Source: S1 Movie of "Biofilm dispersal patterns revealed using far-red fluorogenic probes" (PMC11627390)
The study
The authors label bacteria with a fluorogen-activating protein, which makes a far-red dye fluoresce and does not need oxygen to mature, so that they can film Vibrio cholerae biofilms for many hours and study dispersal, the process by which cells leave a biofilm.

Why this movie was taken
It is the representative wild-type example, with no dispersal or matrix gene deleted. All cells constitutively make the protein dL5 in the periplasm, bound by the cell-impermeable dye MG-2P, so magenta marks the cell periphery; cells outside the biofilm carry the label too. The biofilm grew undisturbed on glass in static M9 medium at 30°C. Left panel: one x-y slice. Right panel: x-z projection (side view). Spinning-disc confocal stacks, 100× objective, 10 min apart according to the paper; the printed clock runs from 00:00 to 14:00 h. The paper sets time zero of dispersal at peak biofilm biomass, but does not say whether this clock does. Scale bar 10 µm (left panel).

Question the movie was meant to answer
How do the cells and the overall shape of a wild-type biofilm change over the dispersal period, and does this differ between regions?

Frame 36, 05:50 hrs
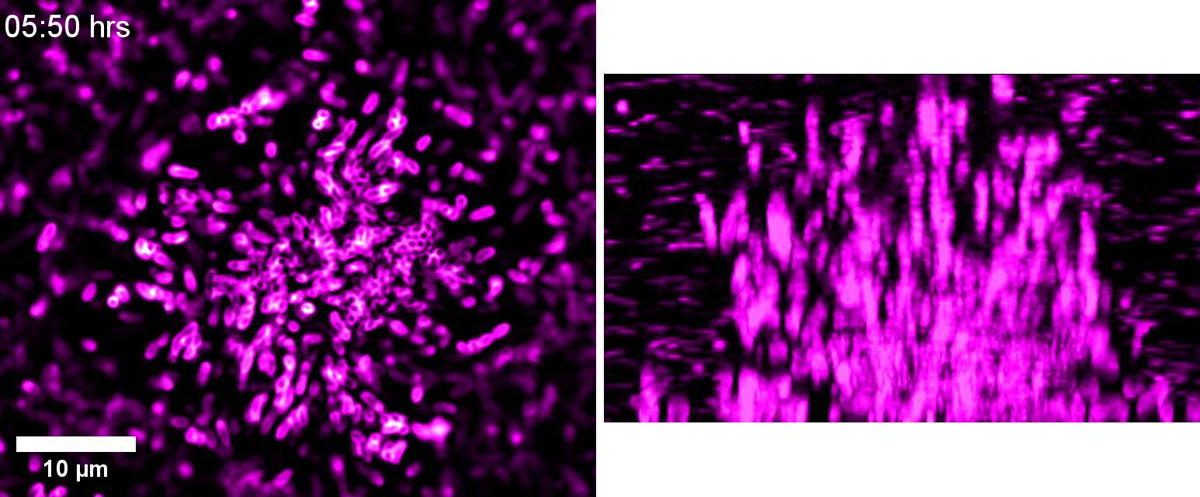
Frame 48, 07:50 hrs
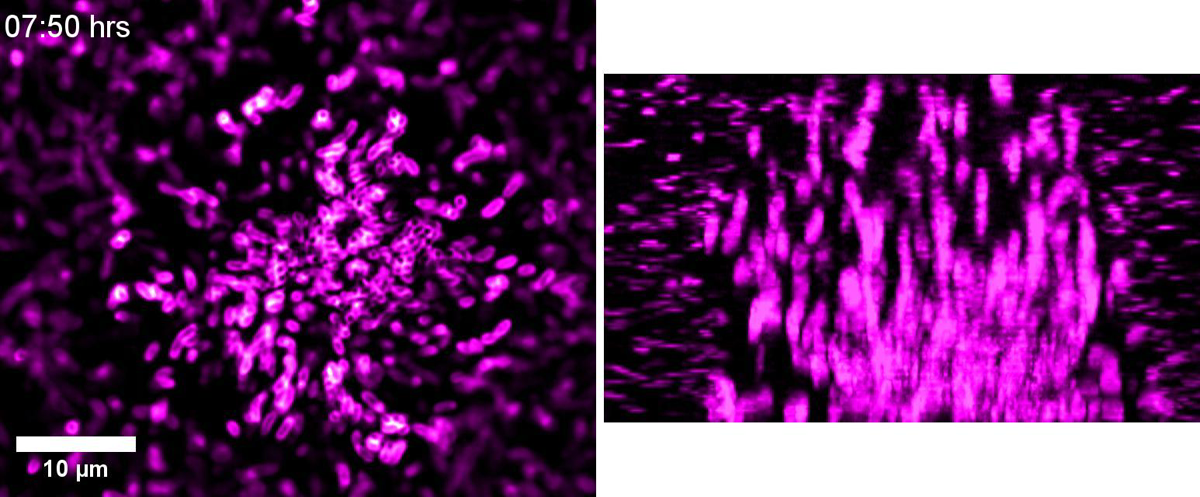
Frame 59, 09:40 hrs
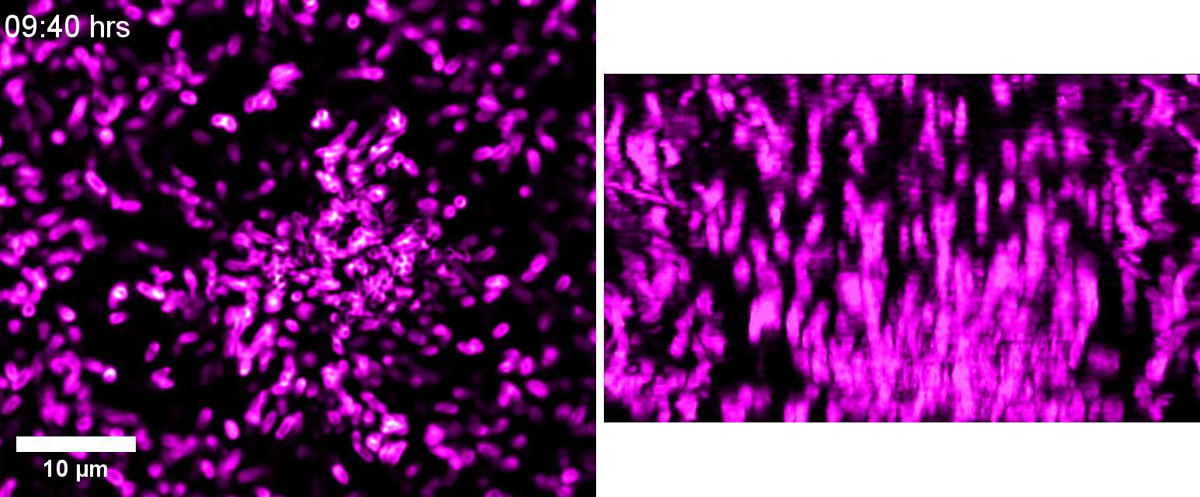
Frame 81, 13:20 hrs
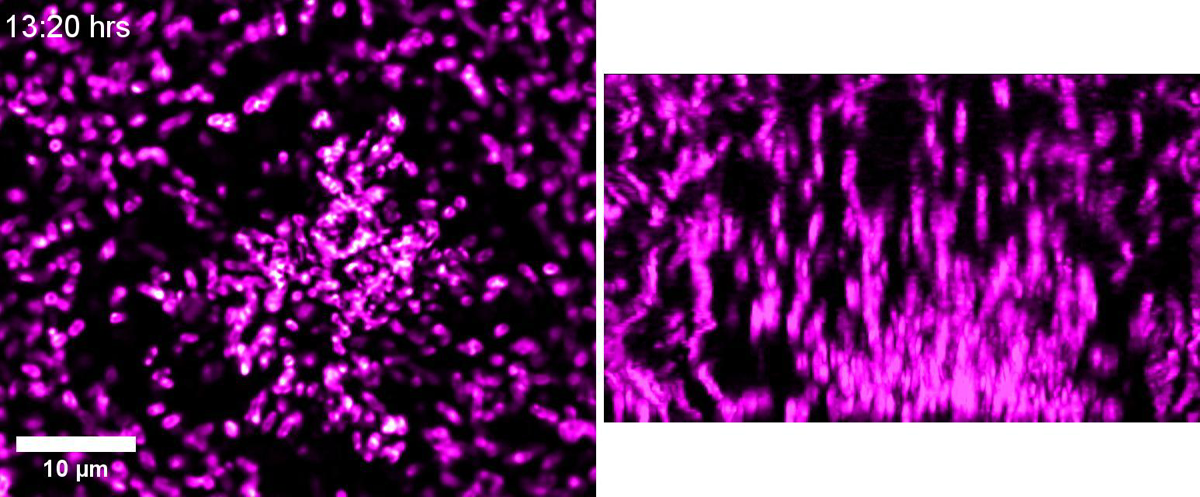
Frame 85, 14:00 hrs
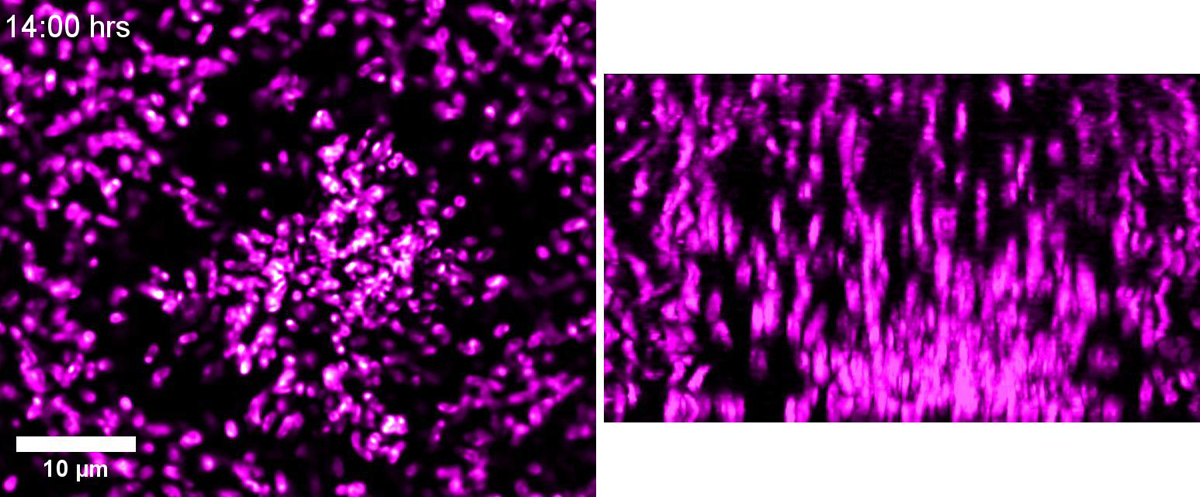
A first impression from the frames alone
Free cells stop sustained swimming almost together, within about 20 minutes. Seen: through 09:20 the free cells leave single-plane streaks or smears. By 09:40 they are sharp short rods in the slice and thick wavy columns in side view, and this lasts to 14:00. Held cells do not shift or dim. Inference: the population crosses a shared energy threshold, for example oxygen or substrate loss that collapses the sodium motive force driving the flagellar motor. Flagellar shedding and a shift in c-di-GMP remain possible. Gradual wear would predict a slow decline, which is not seen. The same study's delta-lapG, delta-rbmB and delta-cheY movies, described in my notes, also switch within 10-20 minutes, so the cause is probably culture-wide and not part of matrix release.

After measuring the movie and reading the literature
Free cholera cells halt swimming nearly all together
Hours into biofilm break-up, most free cholera bacteria in view around the biofilm lose fast swimming within about 10-20 minutes, measured in four of five biofilms filmed long enough and seen by eye in the fifth; the cause was not tested.

What cannot be tested comes first. No oxygen, pH, glucose, membrane potential, flagella or single-cell speeds were measured, so the cause of the change described here is inferred. The change itself is clear.

Free Vibrio cholerae cells around this one wild-type biofilm swim for hours and then, between 09:20 and 09:40, lose fast swimming almost together. A plane-by-plane scan catches a swimmer in one or two planes and a still cell in many. In the fluid, the median height of bright objects is 5-6 pixels in the hour to 09:30 and 14 at 09:40; vertical correlation rises from 0.18±0.06 to 0.59 and later averages 0.45. Held core cells keep place and brightness. Cells still drift afterwards, and a strong slowdown would look the same as a stop.

The first reader missed that at 09:30 the fluid is nearly empty. That is strong in one of five movies, weak in delta-lapG and absent in three, so it is not a general step.

Among biofilms filmed long enough, five of five show the change: four by measurement, and delta-rbmA by image only, since vertical measures do not step there. There is one biofilm per strain, and shared runs cannot be excluded. It does not depend on any one of these four deleted genes. That it is culture-wide is inference from small fields.

An energy threshold is the best reading. Crowded E. coli stop where measured oxygen reaches zero (PMC12541401), the nearest paper opened. Oxygen alone is not secure: the medium contains glucose, the paper's oxygen-sensitive protein dims many hours earlier, and no height order of stopping was found. Loss of the last fuel fits as well. Flagellar ejection occurs in V. cholerae, but in a relative speed falls progressively (PMC6424402).

The first reader separated the stop from matrix release. In the one delta-rbmA movie, the surface layer vanishes in the same 10-minute interval. Fig 5B plots such collapses, without a link to swimming that I found. Cores in the other four strains stay, and wild-type held area was flat for two hours before, so the stop does not end wild-type dispersal.

All five main figures were viewed. The passages read do not report the arrest; free cells are masked out, but the text was not read whole. What is left as new is narrow: a sudden loss of fast swimming late in V. cholerae dispersal, a new case of a known kind. The test is fast single-plane tracking with oxygen, pH and glucose readings, and air or glucose added after the stop.

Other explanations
1) Acquisition change (faster scan, shorter exposure), 4%. For: could turn dashes into columns; stack timing is not available. Against: wild-type held cells unchanged; different clock times in five movies; intermediate frames in delta-lapG and delta-rbmB; near-empty frame 58; x-y streaks also vanish. Not fully clean: delta-lapG core mean falls about 5% over the step (149.5 -> 144.4 -> 141.4).

2) Flagellar ejection on nutrient depletion (PMC6424402, opened), 10%. For: relics in V. cholerae; depleted medium triggers it. Against: in P. shigelloides speed falls progressively and filaments go within a cell cycle.

3) c-di-GMP brake or stationary-phase programme, 7%. For: c-di-GMP can stop motility without losing flagella. Against: cell-to-cell spread over more than 10-20 min is expected; delta-rbmA surface cells detach at the same step (1 biofilm).

4) Acidification by glucose fermentation, 8%. For: glucose medium, late. Against: gradual change expected; unmeasured.

5) Mechanical disturbance, or arrival of already non-motile cells, 4%. For: the f58 gap then denser fluid; wholesale loss in delta-rbmA. Against: no drift of held cells; recurs in every long movie.

6) Phototoxicity, 2%. Against: steady swimming for hours before; not excluded for free cells.

Remainder about 3% unknown. Shares are judgement, not measured.

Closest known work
Nearest, opened: PMC12541401. Dense E. coli in droplets rapidly lose motility where measured oxygen reaches zero, and swimmers deplete the adjoining zone. Same: sudden stop in crowded motile bacteria. Differs: E. coli, imposed density, spatial core, no biofilm, oxygen measured. What is left as new: an abrupt, non-reversing loss of fast swimming around dispersing V. cholerae biofilms, its timing late in dispersal, and its coincidence with detachment in one delta-rbmA biofilm.

Opened: PMC6424402. Polar-flagellated bacteria including V. cholerae eject flagella on nutrient depletion. Same: late motility loss. Differs: progressive with density, no time-resolved population stop.

Search results only, not opened: PMC4014592 (Na+-NQR and V. cholerae motility); PMC7768729 (dispersal screen; a report of the stop there is not excluded); PMC10654082 (motility loss by mutation in M9-glucose).

From memory only, a lead: Douarche et al. 2009, E. coli motility transition on oxygen depletion.

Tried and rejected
- Looped frames as replication: rejected.
- Bottom-up oxygen front: no consistent height order at intermediate frames; delta-lapG f65 is 0.32/0.28/0.22/0.31 top to bottom. Came out against a visible gradient over this field's roughly 25 µm.
- Focus, drift or display change: rejected in wild type from held cells. In delta-lapG core mean falls about 5% over two frames; in delta-cheY and delta-rbmB left-edge correlation falls (0.72 -> 0.32; 0.72 -> 0.58), probably because still free cells now overlie held ones, not proved.
- Slow decline: autocorrelation flat over 16 frames in the main movie, run length over 6 frames; f58 is already slightly raised.
- Delta-rbmA: vertical correlation and run length fail as measures (0.58 -> 0.52; 17 -> 17), and some thick objects float before the step. The case rests on images, horizontal correlation 0.49 -> 0.22 and fluid mean 45.8 -> 75.3.
- Automatic biggest-jump detection picked wrong frames in 3 of 5 movies and was replaced by windows set after viewing, so windows were not chosen blind.
- Stop ending wild-type dispersal: came out against it. After the stop, held area is contaminated by still free cells (it rises in delta-cheY from 0.467 to 0.63 and above).
- Pre-stop emptying as a general step: 1 strong, 1 weak of 5.

